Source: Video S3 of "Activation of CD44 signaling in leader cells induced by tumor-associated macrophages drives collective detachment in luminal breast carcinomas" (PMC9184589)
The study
The authors grow clusters of breast cancer cells with or without TAMs in 3D gels and in mice, and test what the cell-surface glycoprotein CD44 does in the behaviour of the clusters.

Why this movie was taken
It is the control for a CD44 knockdown experiment; a companion movie shows sh-CD44 clusters. Primary cancer cells (EpCAM+/CD45-) and TAMs (CD45+/F4/80+/CD206+) were sorted from MMTV-PyMT mouse mammary tumours. The cancer cells carry a control shRNA (sh-Control), were premixed with TAMs and embedded in a 3D Matrigel/collagen-I gel. Single panel: grey appears to be transmitted light; red is Vybrant CM-DiI, used to pre-stain the TAMs, so cancer cells are not separately labelled. Stated span 0 to 24 h; methods say images were generally taken every 30 min, but the file has more frames than that implies, so the interval is unsure. No clock or scale bar is seen in the supplied frames; scale not given.

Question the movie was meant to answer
What do the shape, edge and extent of a control cluster mixed with TAMs do over a day in the gel, for comparison with CD44 knockdown?

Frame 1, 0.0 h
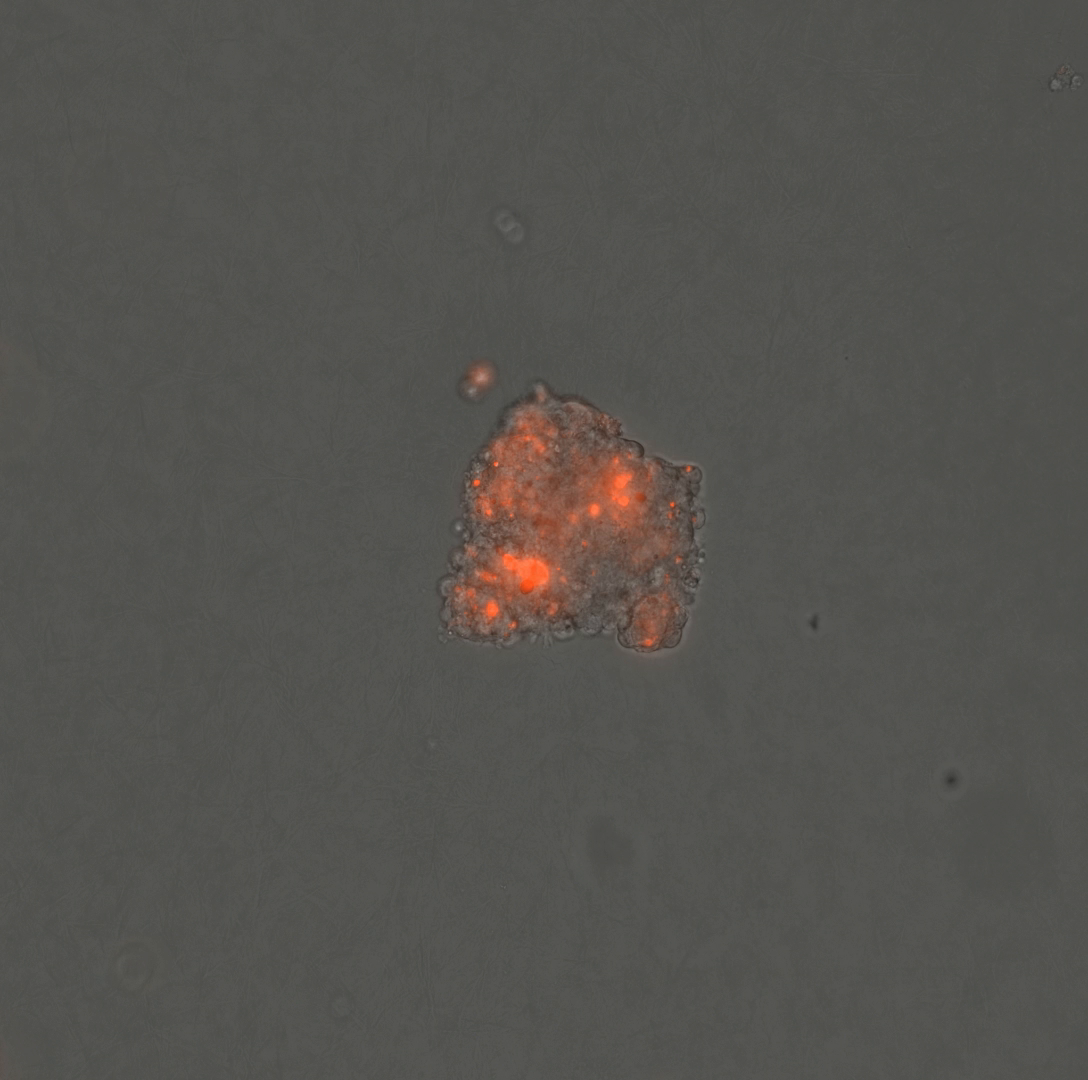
The cluster starts as a compact aggregate of mammary carcinoma cells with macrophages mixed in, not yet visibly invading the gel around it. Luminal PyMT tumour cells normally hold together through E-cadherin junctions. They can invade as a group when leader cells at the rim extend protrusions, grip collagen and pull their neighbours along. In other tumour models, TAMs promote this with growth factors such as EGF and with matrix-degrading proteases. CD44 binds hyaluronan and other matrix ligands and links to the actin cortex through ERM proteins, so it could affect both cohesion and traction. These sh-Control cells should keep their CD44, giving the baseline for judging the knockdown.

For now the rim is scalloped by rounded, bulging cells, with only a few short, blunt projections and no strands reaching into the gel. The angular outline probably reflects how the aggregate was assembled and handled, and one corner carries a smoother lobe that may be a smaller cluster joining it. CM-DiI marks intense patches and scattered spots within the mass, consistent with TAMs interspersed unevenly among cancer cells; the diffuse signal is probably out-of-focus light or dye passed to other cells. One labelled body, perhaps a TAM, sits just outside the cluster.

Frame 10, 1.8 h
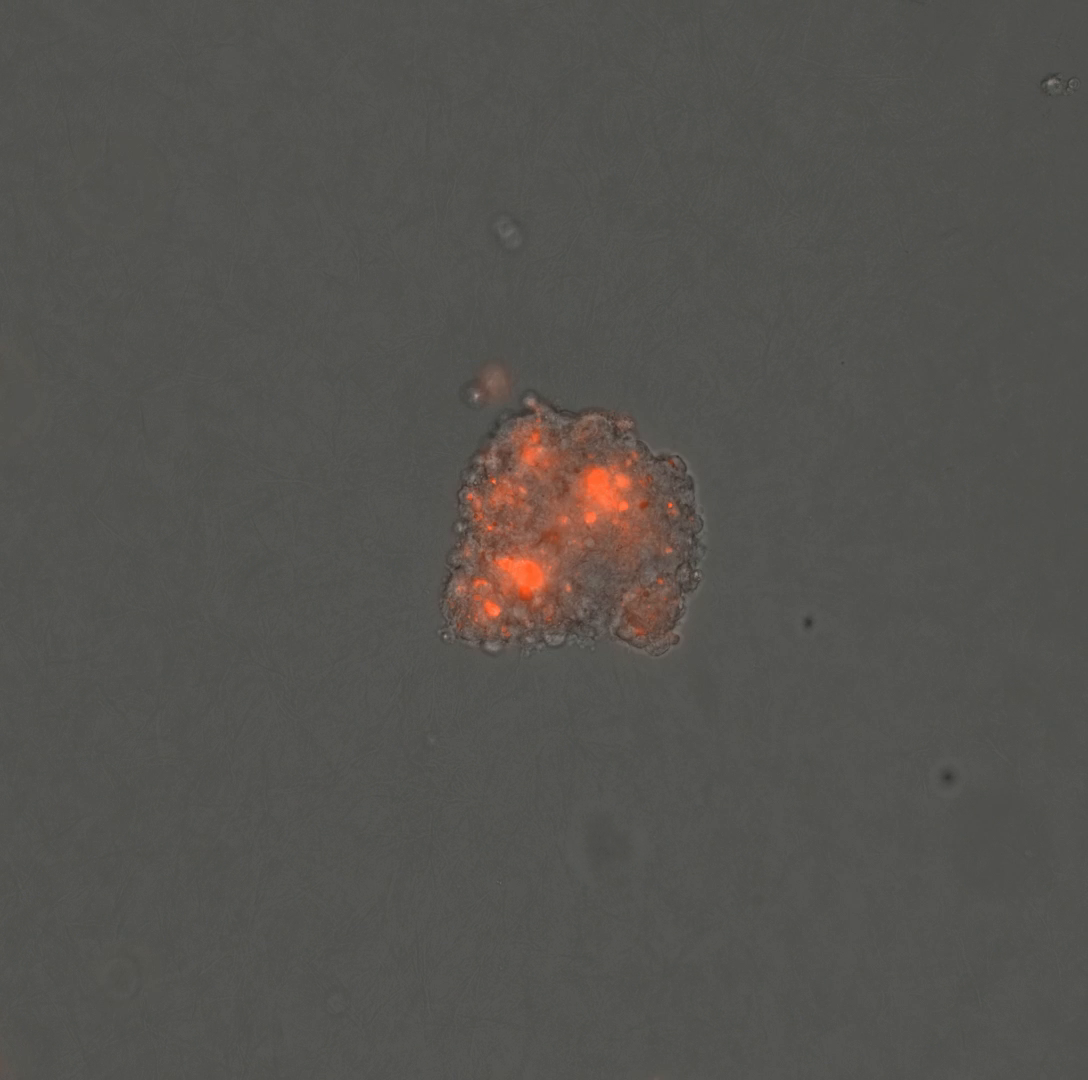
The cluster is smoothing its outline without spreading, and it is already drawing in the gel: its angular corners soften and the notch along its upper edge shallows, while its projected area stays the same. Early rounding like this fits cells tightening their junctions and pulling with cortical actomyosin, which would minimise exposed surface. The corner lobe loses its smooth round contour and flattens, perhaps as its cells rearrange against the main mass, though a focus change could contribute.

Rim cells still bulge as separate rounded units, and no strand enters the gel. The one exception is the small knob at the apex, which has lengthened slightly into a blunt finger; whether it is a leader-cell protrusion is unclear.

The fine texture of the surrounding gel shifts toward the cluster by about 2% of the cluster's width, least on the left. Pulling therefore precedes any clear invasion, as reported for glioblastoma spheroids in collagen, where tissue surface tension affects the early deformation (PMC11069407). The CM-DiI-labelled body outside and its unlabelled neighbour move closer too, so the gel probably carries them, although the labelled one also shifts around its partner. One labelled patch inside brightens early; labelled cells shifting into focus is likelier than new TAMs arriving.

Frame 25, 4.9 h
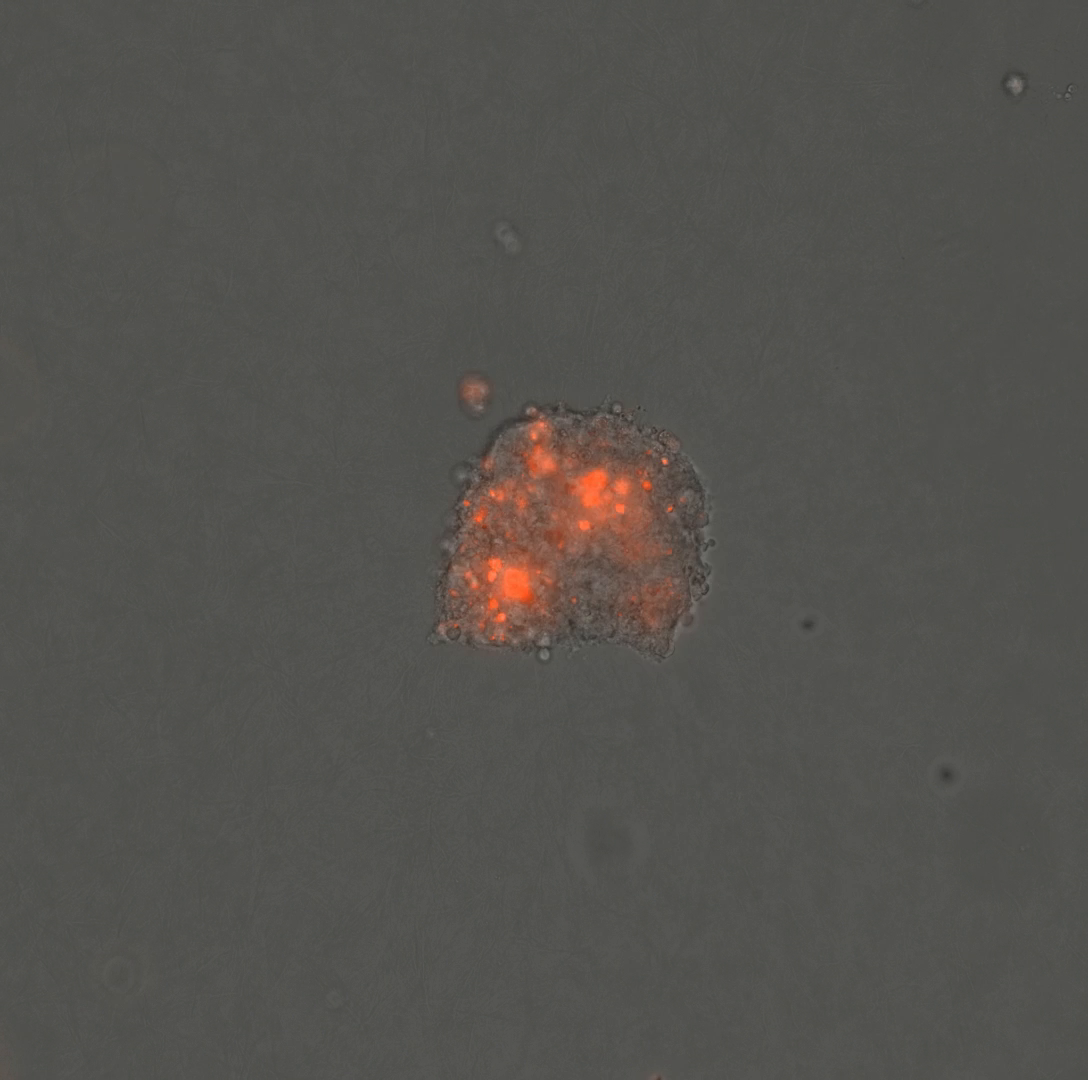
The cluster is knitting its separate parts into one cohesive tissue while it keeps hauling the gel inward. The notch at its upper shoulder fills in by about 4 h, leaving a smooth dome, and the corner lobe loses its boundary with the main mass. This supports the idea that it was a smaller cluster being absorbed. Fewer cells bulge from the rim, as expected if they flatten and extend junctions with their neighbours; a few small round bodies stay outside, perhaps loosely attached or dying cells.

The two lower corners behave differently: they sharpen into short points, with the edge between them bowing inward. The base widens, and projected area is now about 7% above the start. Cells there are probably gripping the matrix while the edge between contracts, but no strand enters the gel. The apical finger has shortened to a rounded knob, arguing against a lasting leader protrusion.

TAM-associated patches keep their general places, although one resolves into discrete spots. The labelled body outside swings around and overlaps its neighbour. Despite that wobble, its net inward shift since the start matches the gel beside it, so passive carriage explains it better than crawling toward the tumour.

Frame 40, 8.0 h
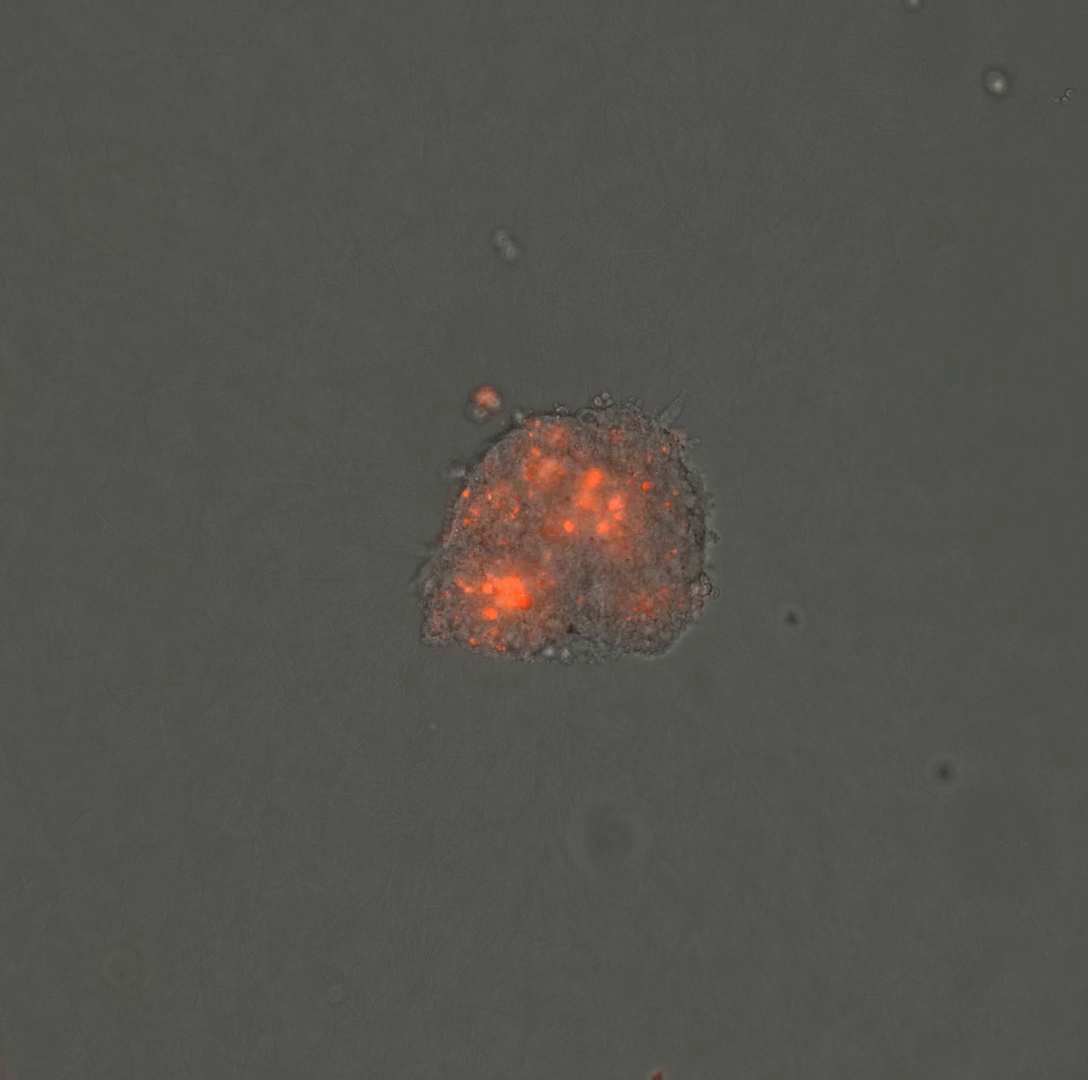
The cluster's rim begins to probe the gel while the whole tissue goes on pulling matrix toward itself. The gel's fine texture has by now moved inward on every side, by about 5–6% of the cluster's starting width nearby and less farther away, as expected if cells haul collagen through integrin adhesions and actomyosin. The left side, almost still until about 5 h, has joined in. The CM-DiI-labelled body outside moves in at much the same rate as the gel next to it, so it is probably carried, though some crawling remains possible.

On the upper right shoulder, a cell extends a tapered spike into the matrix: a short process is present at 6.2 h, it is longest at 7.4 h and it persists, broader, at 8 h. This is the clearest candidate leader-cell protrusion so far. It shows no obvious dye, so it may belong to a cancer cell, but no followers enter behind it.

At the base, the right-hand point rounds off and the bowed edge fills, so that corner was not a lasting invasive tip. The left corner broadens outward, and projected area is now some 15–20% above the start. Inside, the central TAM-associated patch separates into distinct spots, through cell rearrangement or changing focus.

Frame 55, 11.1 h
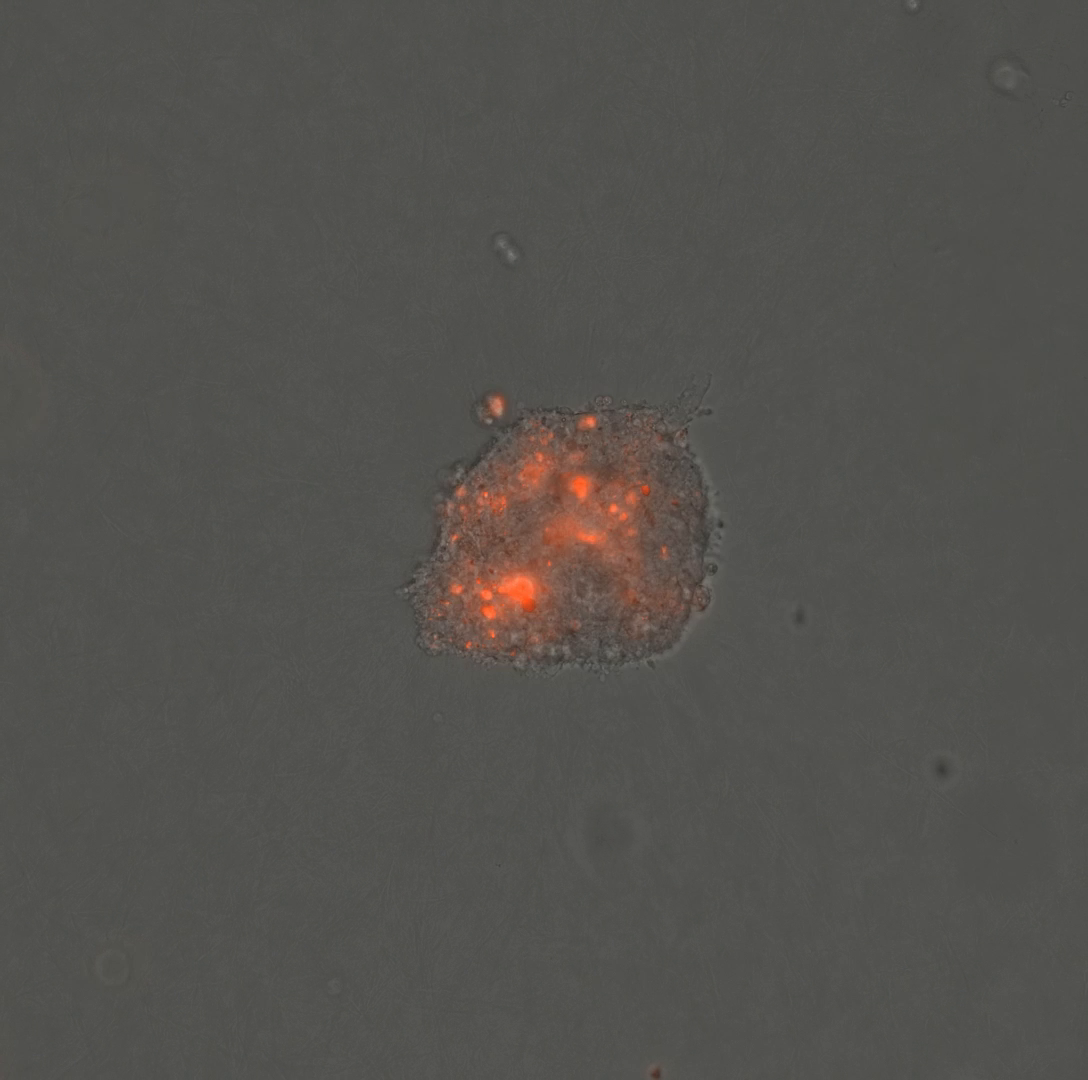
The cluster is shifting from rounding up toward probing the gel, with its rim cells making protrusions that extend, retract and re-form. On the upper right shoulder, the spike blunts into rounded knobs by about 9.4–10 h. Longer, forked processes then reach out from the same place by 11.1 h, so that site stays active even though the first protrusion did not last. This fits cycles of actin-driven extension and failed adhesion before a leader cell gains firm grip. A second point grows from the lower left flank from about 10 h. Neither carries obvious CM-DiI or a column of followers, so this is not yet collective invasion.

The base fills outward and its internal cleft disappears as the tissue consolidates, and projected area reaches about a quarter above the start. The gel texture keeps moving inward on all sides, including the right, so traction is sustained around the whole cluster even while individual protrusions fail. Two bodies on the right wander outward against this flow; they may move by themselves or shift in depth.

The labelled body outside now nearly touches the rim. Inside, TAM-associated spots separate, and one brightens near the upper edge from 9.4 h, through migration or a focus change.

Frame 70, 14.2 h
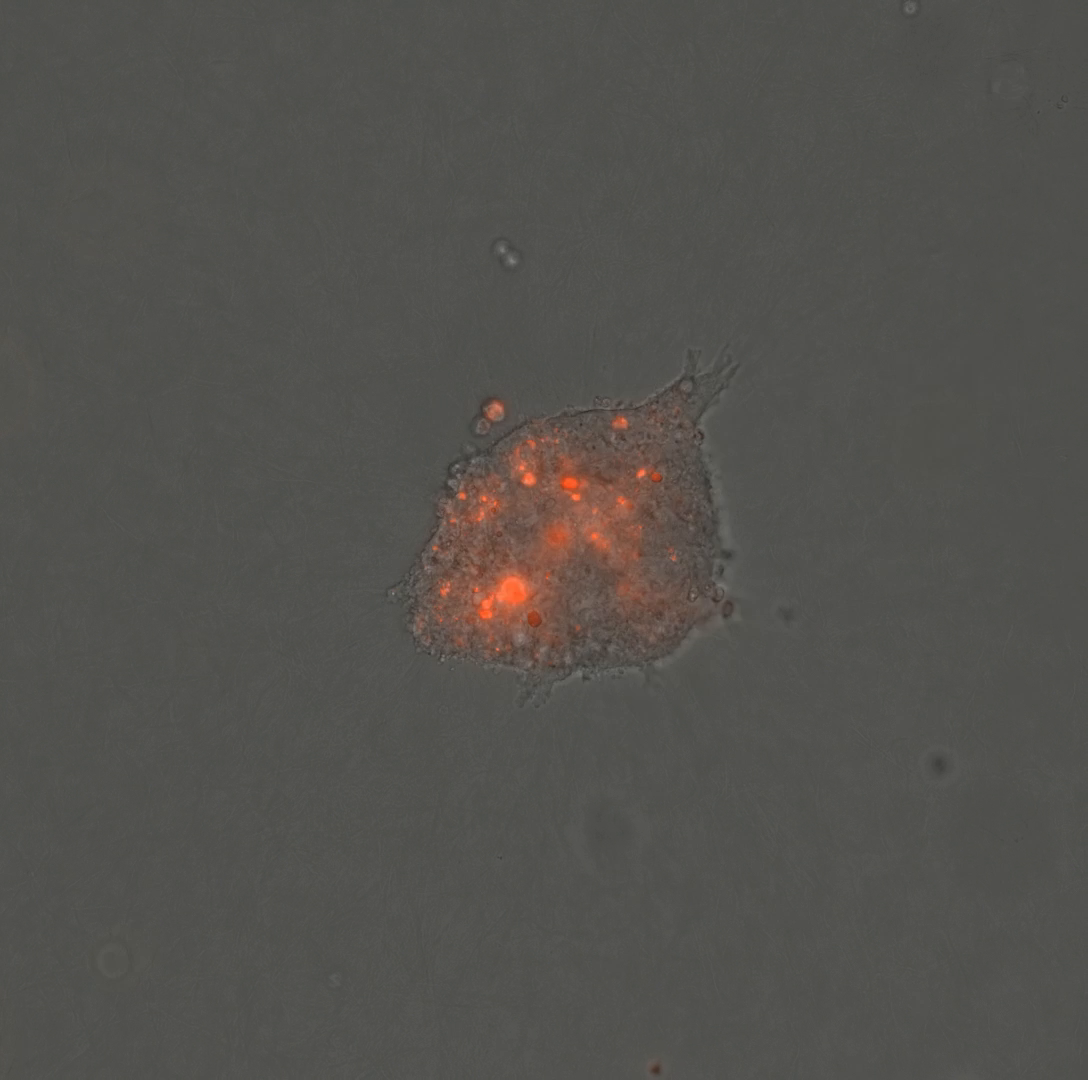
The cluster has moved from probing to the start of collective invasion, because tissue now follows the protrusions at the upper right shoulder. The forked processes there gain a broad, wedge-shaped base by about 12.7 h, and by 14.2 h the wedge is continuous with the main mass and splits into several long tips. The adjoining upper edge is drawn taut toward it, and a TAM-associated spot beneath that edge shifts the same way. This fits leader cells gripping collagen and pulling followers through intact junctions. The spot may be carried passively with the tissue, and the tips show no obvious dye, so this does not show TAMs leading.

New branched processes emerge from the base around 13.5 h, while the left flank keeps its short point. The gel still moves inward all round, by now about 10% of the cluster's starting width close by, so the wedge advances outward through matrix that is itself being reeled in. The opposite shoulder smooths and recedes slightly, leaving the labelled body outside unjoined, so its earlier approach did not lead to entry.

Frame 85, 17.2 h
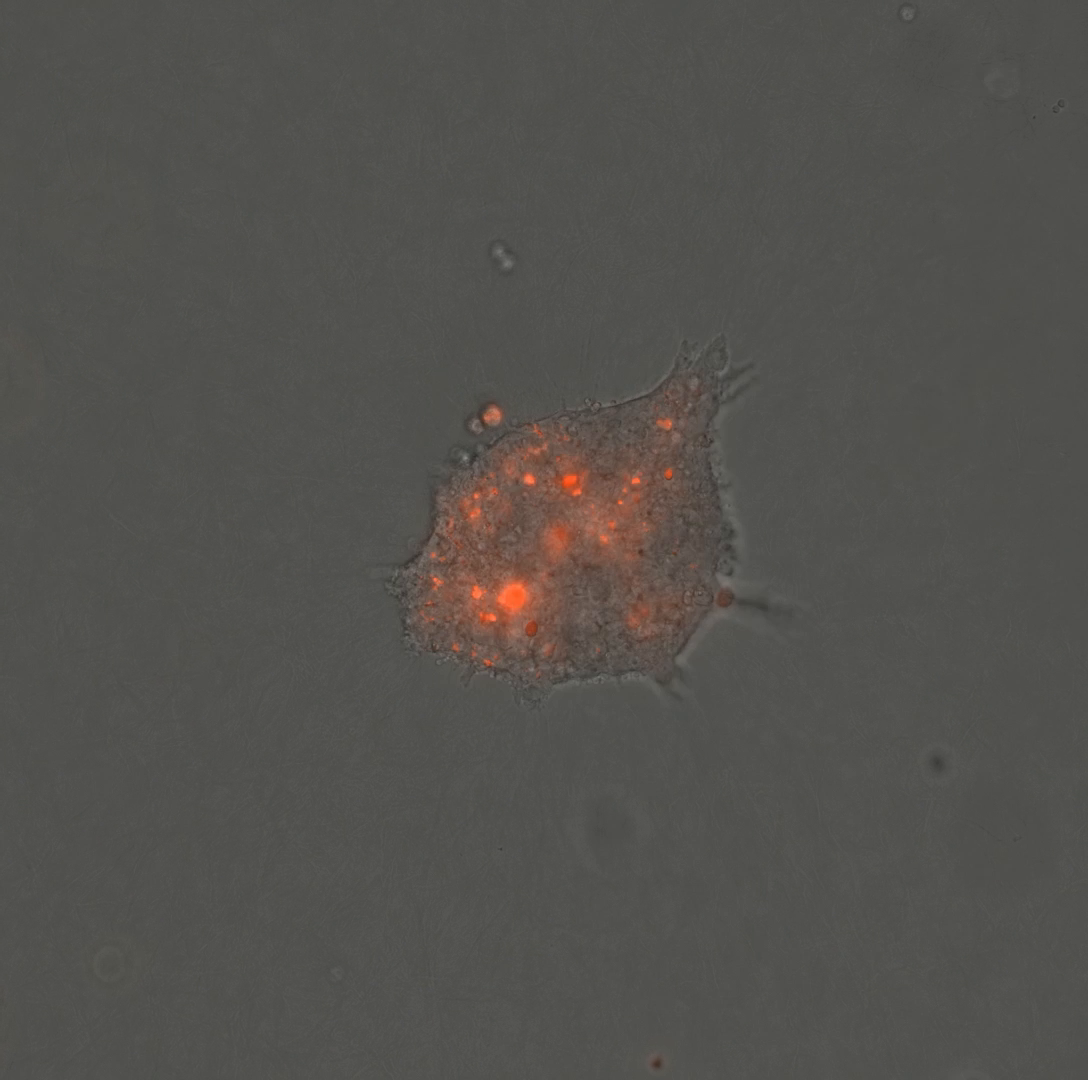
The cluster is extending its collective invasion and anchoring at more places. At the upper right shoulder, the wedge thickens into a broad horn while its tips change from slender processes to wider lobes, with side processes persisting. The TAM-associated spot under the upper edge moves well into the horn's base, and a second labelled body shifts slightly the same way. Cells behind the front are therefore being drawn or crawling forward; the labelled cells still follow rather than lead.

Other corners become active. A process projects from the lower right corner by 14.8 h and lengthens toward the nearby gel body, which can no longer be told apart from it by 17.2 h. It is out of focus, so whether they join is unclear. A rounded labelled body sits at its base, perhaps a TAM, but may not produce it. Another process grows at the base nearby, and the left flank's point broadens. Edges between these corners run straight or bow inward, probably because actomyosin tension acts between adhesive anchors. The basal processes from 13.5 h shorten into blunt lobes, so not every protrusion gains a lasting grip.

